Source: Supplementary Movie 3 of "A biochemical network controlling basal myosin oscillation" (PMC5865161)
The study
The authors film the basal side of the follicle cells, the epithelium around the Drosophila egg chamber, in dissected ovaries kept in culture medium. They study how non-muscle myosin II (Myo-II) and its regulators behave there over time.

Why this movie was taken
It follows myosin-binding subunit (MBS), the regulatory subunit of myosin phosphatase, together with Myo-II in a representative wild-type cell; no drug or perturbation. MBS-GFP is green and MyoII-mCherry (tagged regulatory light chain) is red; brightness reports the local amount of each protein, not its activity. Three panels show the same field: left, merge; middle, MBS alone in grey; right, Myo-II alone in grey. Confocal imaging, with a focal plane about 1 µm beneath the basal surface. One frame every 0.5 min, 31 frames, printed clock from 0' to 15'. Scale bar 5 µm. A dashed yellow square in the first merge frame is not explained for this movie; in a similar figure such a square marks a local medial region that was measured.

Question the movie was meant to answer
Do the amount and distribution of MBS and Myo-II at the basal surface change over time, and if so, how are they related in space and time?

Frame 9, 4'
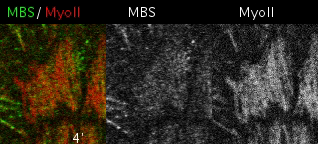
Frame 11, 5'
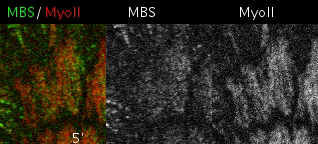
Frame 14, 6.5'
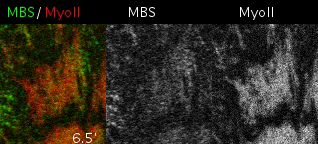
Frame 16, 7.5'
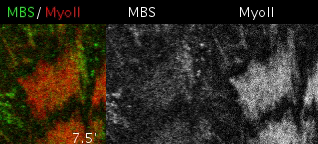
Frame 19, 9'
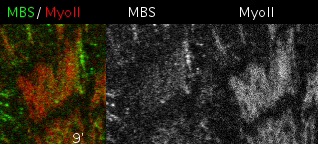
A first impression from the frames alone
A second MBS pool condenses from diffuse haze and puncta into a lasting beaded line that ignores the myosin cycle. Seen: MBS is granular at the upper neighbour-facing side around frames 8-9, forms a diffuse band by frames 12-17, sharpens into a bright beaded line at frames 18-20, and persists to frame 31 while medial Myo-II falls, refills and falls again. It is the brightest MBS structure in the movie, yet Myo-II shows no matching line. Established: MBS targets the phosphatase to myosin, so a myosin-poor MBS cable is not simply explained by that role. Inference: this could be phosphatase held at a basal cell edge, junction or adhesion row by another partner, a store, or a barrier that keeps myosin from assembling past the margin. Slow tilt of the plane bringing a deeper lateral membrane into view is the main alternative.

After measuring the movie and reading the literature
A beaded phosphatase line at one cell margin
In one filmed cell, and in neither of the two other comparable recordings, the myosin phosphatase subunit MBS changes from a broad haze to a bright beaded line at one edge of the myosin sheet and stays there while myosin falls, refills and falls; a slow change in what the optical plane cuts could produce the same picture.

What cannot be tested comes first: there is one optical plane, no membrane or actin marker and no z-stack, so whether MBS arrives at the margin or merely comes into view is undecided. The count is one margin of one cell, absent in both other MBS movies without forced clustering (Movie 4 by eye, Movie 11 measured).

The follicle cell's basal surface carries a medial myosin sheet that fills and empties, and the movie shows the phosphatase subunit MBS with it. The first reader noticed MBS becoming a lasting beaded line on one side.

The line is real. Ridge contrast is near noise until frame 12, intermediate in frames 13-16, about 40 grey levels by frame 20, and holds to frame 31; comparison tracks give 10-18. The brightest MBS pixel is on or beside it in 13 of 13 frames from 19 on. Medial myosin falls, refills once and falls again meanwhile. Ridge contrast does not follow (r=-0.12), but raw line brightness gives r=+0.33, and 13 linked frames cannot exclude weak coupling.

Other results went against the first reading. A myosin strand lies on the same path in frames 13-18 and 26-31, weak only in 21-24; the line is within a pixel of the myosin sheet's edge in 18 of 20 frames from 12 on. Transfer from haze or puncta is not shown: flanks do not fall in step and puncta show no trend.

I favour an oblique MBS-bearing edge slowly coming into section (50%). The field jumps sideways at frames 6-7 and 13-14, the second just before the sharpening. Against this, contrast climbs for about six frames, other texture does not step, and the growth of dark gaps is essentially over by frame 14. Loading onto a peripheral fibre (28%) has precedent: MBS lines on myosin strands at frame 1 here and in Movie 11, where the line fades, and the catalytic partner Flw dotted along basal bundles at stage 9 (PMC4759631). Myosin-independent recruitment (17%) remains open.

The paper does not report the line. Supplementary Fig. 2a shows this cell, but its stills match by eye about frames 4, 7, 10 and 13, before the line sharpens; its plots use a medial square or whole cell. That match also implies a twofold clock difference between figure and movie. Fig. 1b shows MBS puncta around myosin patches.

What is left as new is narrow: one cell, one margin, one refill. Store or barrier roles are untested.

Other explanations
1) MBS genuinely loading onto a peripheral stress fibre or its adhesion sites: about 28%. For: Myo-II ridge on the same path in f13-18 and f26-31; MBS lines on Myo-II strands at f1 of this movie (right edge, Myo ridge 28) and at f1 of Movie 11; Flw-YFP dotted along basal bundles at stage 9. Against: MBS ridge stays 36-44 while the Myo-II ridge falls to 7 to -1 in f21-24; the Movie 11 line fades. No F-actin or Talin channel, so untested.
2) True recruitment of MBS to basal junction or lateral membrane, independent of myosin: about 17%. For: persistence, margin position, puncta in the adjacent gap; basal E-cadherin is punctate along the membrane. Against: 1 margin of 1 cell, 0 of 2 other MBS movies, no membrane marker, Myo-II strand on the path for much of the time.
3) Display scaling, bleaching, saturation or noise: about 5%. Against: panel median 35-40, few saturated pixels, other tracks 10-18.
A barrier to Myo-II assembly, or a store, is untested; the Myo-II edge could already be seen before the line.

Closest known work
Nearest: PMC4759631 (opened by keyword): Flw-YFP, the catalytic partner, at tips of basal bundles at stage 6 and dotted along them at stage 9. Same: punctate phosphatase on linear basal structures. Left as new: in one cell, MBS appearing at one sheet margin and staying through one myosin refill, including f21-24 when no Myo-II ridge is on its path.
PMC5865161 (source, opened): medial MBS pulses; peripheral MBS puncta in images; no lasting line described.
PMC5399299 (opened by keyword): basal E-cadherin punctate along the membrane; integrin and Talin at both sides of Myo-II fibres; candidate hosts, MBS not described in passages read.
PMC7174421 (opened by keyword): Myo-II not enriched in the sub-basal contact zone, with E-cadherin and interdigitating filopodia; explains a Myo-poor edge, not MBS.
Searches on MYPT1 or Mbs at junctions gave no direct match in titles or openings; hits not opened.

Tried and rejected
Noise or scaling: rejected by comparison tracks and stable medians. One refocus step as sole cause: not supported, contrast climbs f14 to f20 without a texture step elsewhere. 'No Myo-II counterpart': rejected for f13-18 and f26-31. Haze transferring into the line: not supported by flank intensities. Puncta being consumed: no trend. Movie 12 as replicate: rejected, light-forced clusters. Medial-box MBS against Myo-II: r=0.17 at zero lag in a fixed, unregistered box, not a test of the published 1-min lag. Not done: ridge measurement of Movie 4; z-stack, membrane and actin tests (no data). Ridge paths before f13 are ill-defined.

